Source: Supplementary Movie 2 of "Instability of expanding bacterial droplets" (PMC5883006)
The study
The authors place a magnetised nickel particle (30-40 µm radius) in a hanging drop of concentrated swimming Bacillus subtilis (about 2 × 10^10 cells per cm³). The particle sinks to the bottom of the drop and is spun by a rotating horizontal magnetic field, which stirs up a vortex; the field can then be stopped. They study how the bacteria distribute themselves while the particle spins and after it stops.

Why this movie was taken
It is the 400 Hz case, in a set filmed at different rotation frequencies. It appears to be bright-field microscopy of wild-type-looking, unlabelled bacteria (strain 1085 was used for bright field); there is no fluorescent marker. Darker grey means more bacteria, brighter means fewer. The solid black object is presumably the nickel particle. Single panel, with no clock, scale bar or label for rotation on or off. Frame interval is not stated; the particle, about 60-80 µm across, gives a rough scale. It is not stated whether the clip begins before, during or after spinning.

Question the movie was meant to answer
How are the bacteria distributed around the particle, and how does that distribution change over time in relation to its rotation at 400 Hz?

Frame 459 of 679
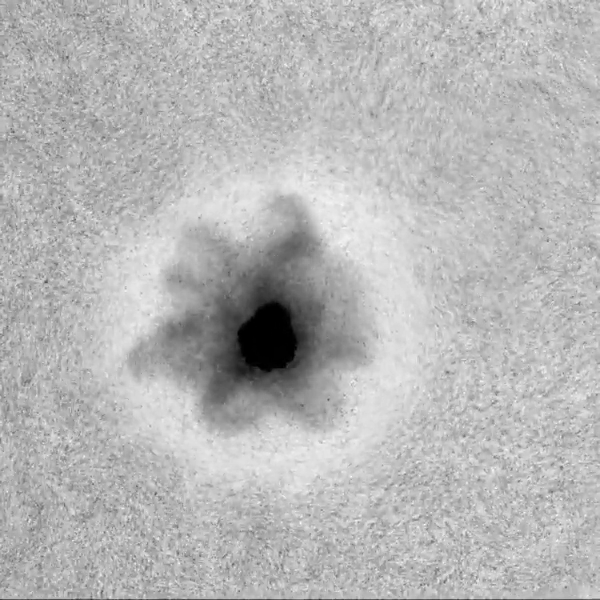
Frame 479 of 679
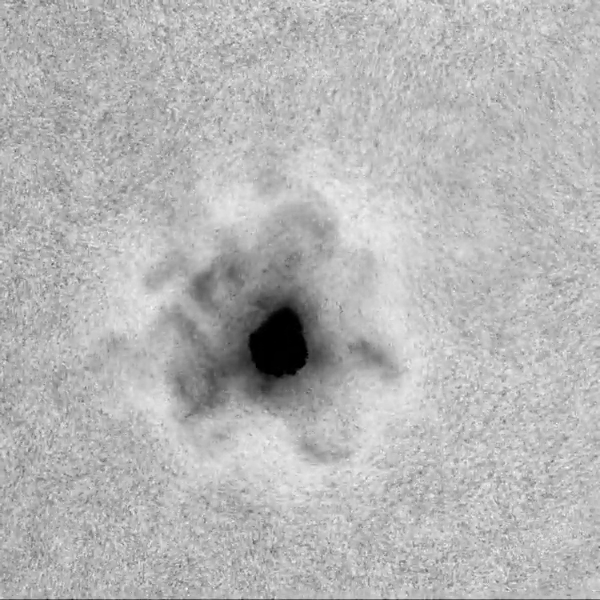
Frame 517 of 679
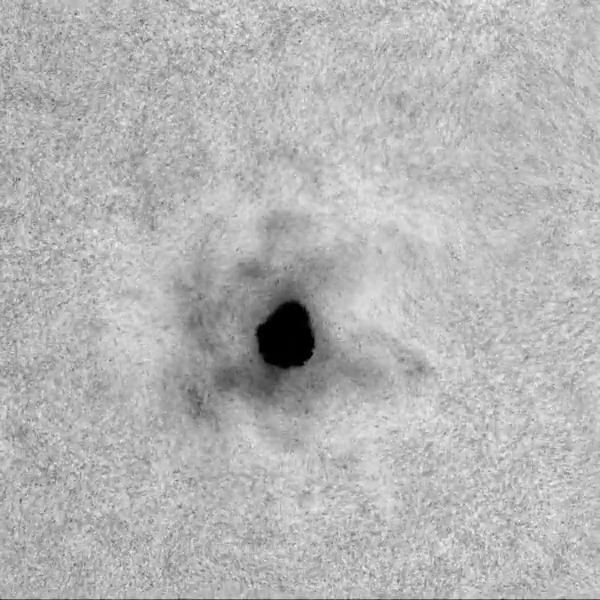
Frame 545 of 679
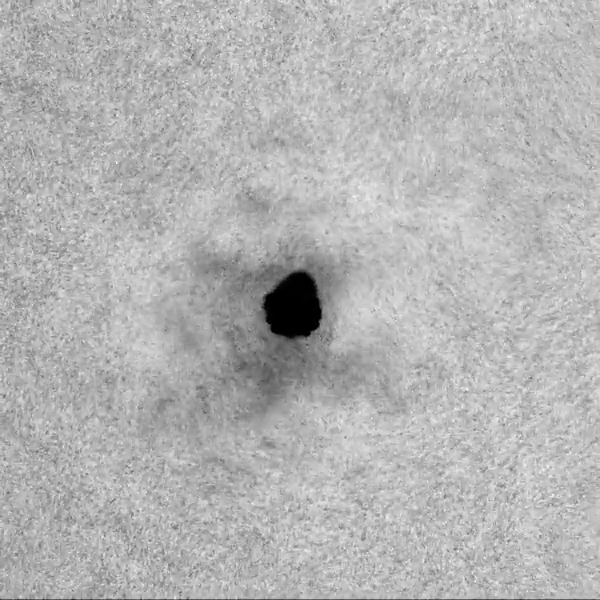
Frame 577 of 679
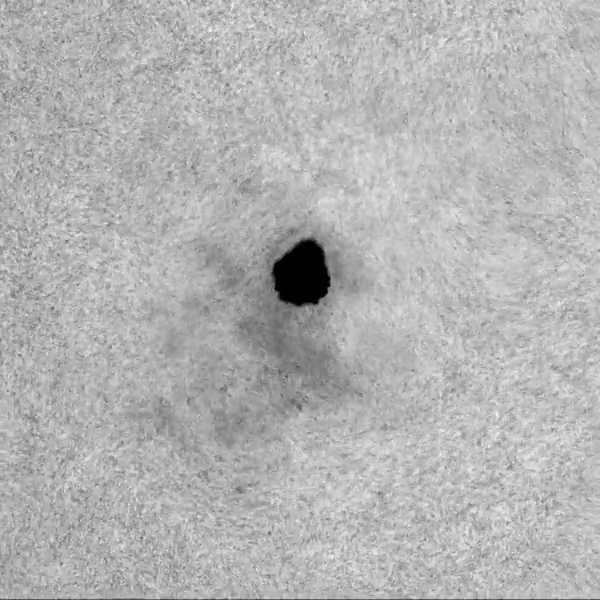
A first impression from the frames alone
Cells bunch into dark caps and crescents at plume tips while the stems behind them pale. Seen: by 465-485 several plumes are not simply darkest at their base. One has a dark curved margin around a paler inside, and others end in dark crescents or bands nearly detached from the core. Passive dilution from a dense source should leave the tip palest. Inference: outward-aligned swimmers pile up where the front slows, or a vortex pair at the plume head rolls cells into a cap. Stacking in depth could also darken the tips. The earlier notes mention folding but not this accumulation at the fronts.

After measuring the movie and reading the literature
Some bacterial plumes end darker than their stems
When the spinning particle stops and the packed bacteria burst outward, three measured plumes in one movie came to have heads darker than the stems behind them, and in all three the stem faded, while only one head stayed about equally dark for a time.

When the 400 Hz particle stops, the packed disc of Bacillus subtilis bursts into about 6-8 lobes. The first reader saw that some end in dark caps while their stems pale. That holds in 3 of 3 plumes measured, chosen because caps were visible; the left flank was not measured. In the right plume a streak separates around frame 475 and bends into a crescent by 499-503. Its ridge rises from stem to tip by 0.18 OD at 475 and 0.27 at 491, against noise of about 0.026. Before the stop, 6 of 6 sectors are monotonic.

The tests that would settle the cause could not be run: depth imaging, cell orientation and a closed mass budget. One that was run went against a simple account. Divergence at the heads was positive in 10 of 10 measurements, so gathering at their centres is not shown, yet the right head did not fade as that divergence would predict.

What is seen is that the stems fade in all three. The heads differ. The right head holds, 0.58 at frame 459 and 0.61 at 491, then drops to 0.43 by 507. The lower-right head pales to 0.33 and re-darkens to 0.41. The upper-right head falls from 0.81 to 0.56. So 'bunching' is supported only modestly, in one head, and stem fading carries most of the contrast.

At frame 473 the stem moves more slowly than the head in 2 of 2 plumes followed, and speed drops just ahead of the tip. This would stretch the stem and compress the leading edge. By 489 the stretching is weak or absent in the lower right. Opposite rotation flanks the right head, but the lower-right pair is lopsided and any jet has one. I put stem stretching as the main cause at about 50%; piling up of swimmers, curling and depth effects remain open.

The pattern repeats weakly in one plume of the only other unstable movie (160 Hz). The stable 40 Hz movie has no plumes, so it cannot test caps.

The paper partly has it: Fig. 1c appears to be this event with the detached head, and Fig. 2f plots an outward-moving density peak. The text read does not describe dark heads or pale stems. The nearest outside result is the exploding Janus-swimmer crystal. What remains new is a small per-plume measurement, so interest is low to moderate.

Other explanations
1. Swimmers pile up where the front slows (the first reader's idea), about 20%. For: front slowing in 2 of 2; lower-right re-darkening about 20%; the right head not fading despite positive divergence; outward polar order at the rim of a released Janus crystal (PMC4792924). Against: right head gained at most about 10%, upper-right head faded, divergence at heads positive 10 of 10. Orientation untested.
2. Vortex pair rolls cells into a cap, about 10%. For: opposite vorticity either side of the right head at 465 (-0.134/+0.136), 473 (-0.074/+0.150) and weakly 481 (-0.074/+0.099); crescent bending. Against: lower right lopsided (-0.043/+0.140 at 465; -0.067/+0.130 at 473; -0.036/+0.100 at 481), gone at 489; ambient s.d. 0.064-0.076; a pair accompanies any jet.
3. Depth, tilt or folding of the layer, about 17%. For: bright-field OD is a column total; positive divergence with unfaded head allows inflow from depth. Against: the paper reports a layer of near-constant height without strong vertical modulation, but OCT takes about 1 s per frame and does not resolve caps. Not excluded.
4. Focus or display artefact, about 3%. Against: features travel with the plumes for over 30 frames; controls flat.

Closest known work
Nearest: PMC5883006 (the source, opened). Same event printed in Fig. 1c, and an outward-moving peak in Fig. 2f. Left as new: only the per-plume measurement (head darker than stem in 3 of 3 measured, stem fading) and the pull-out seen in 2 of 2 at frame 473.
PMC4792924 (opened, passages): a released Janus-swimmer crystal 'explodes' as a travelling wave with outward polar order spreading from its perimeter. Same: confined swimmers released as an outgoing front. Differs: synthetic swimmers, circular spread; no plumes or caps in the passages read.
PMC4814579 (opened, passages): trapped bacteria swim away after rotation stops; dilute, and the source paper says no instability was observed.
PMC6299137, PMC12806025, PMC7419309: abstract openings only; swarm interface erosion, and gravity- or field-driven plumes.

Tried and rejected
Cap mass by fixed threshold: right 164 (459), 331 (483), 107 (511), which taken at face value would favour accumulation then loss; rejected because mask area grew from 416 to 990 px as the head separated. Lower right 91 (459), 125 (479), 41 (491), same limitation. Automated peak search before frame 475 often locked on the outer ambient ring, and likewise in Movie 3. The left and upper-left readout was truncated and is not used. Divergence did not show convergence at head centres. Orientation not attempted. Matching Fig. 1c to frame 471 was by eye only.

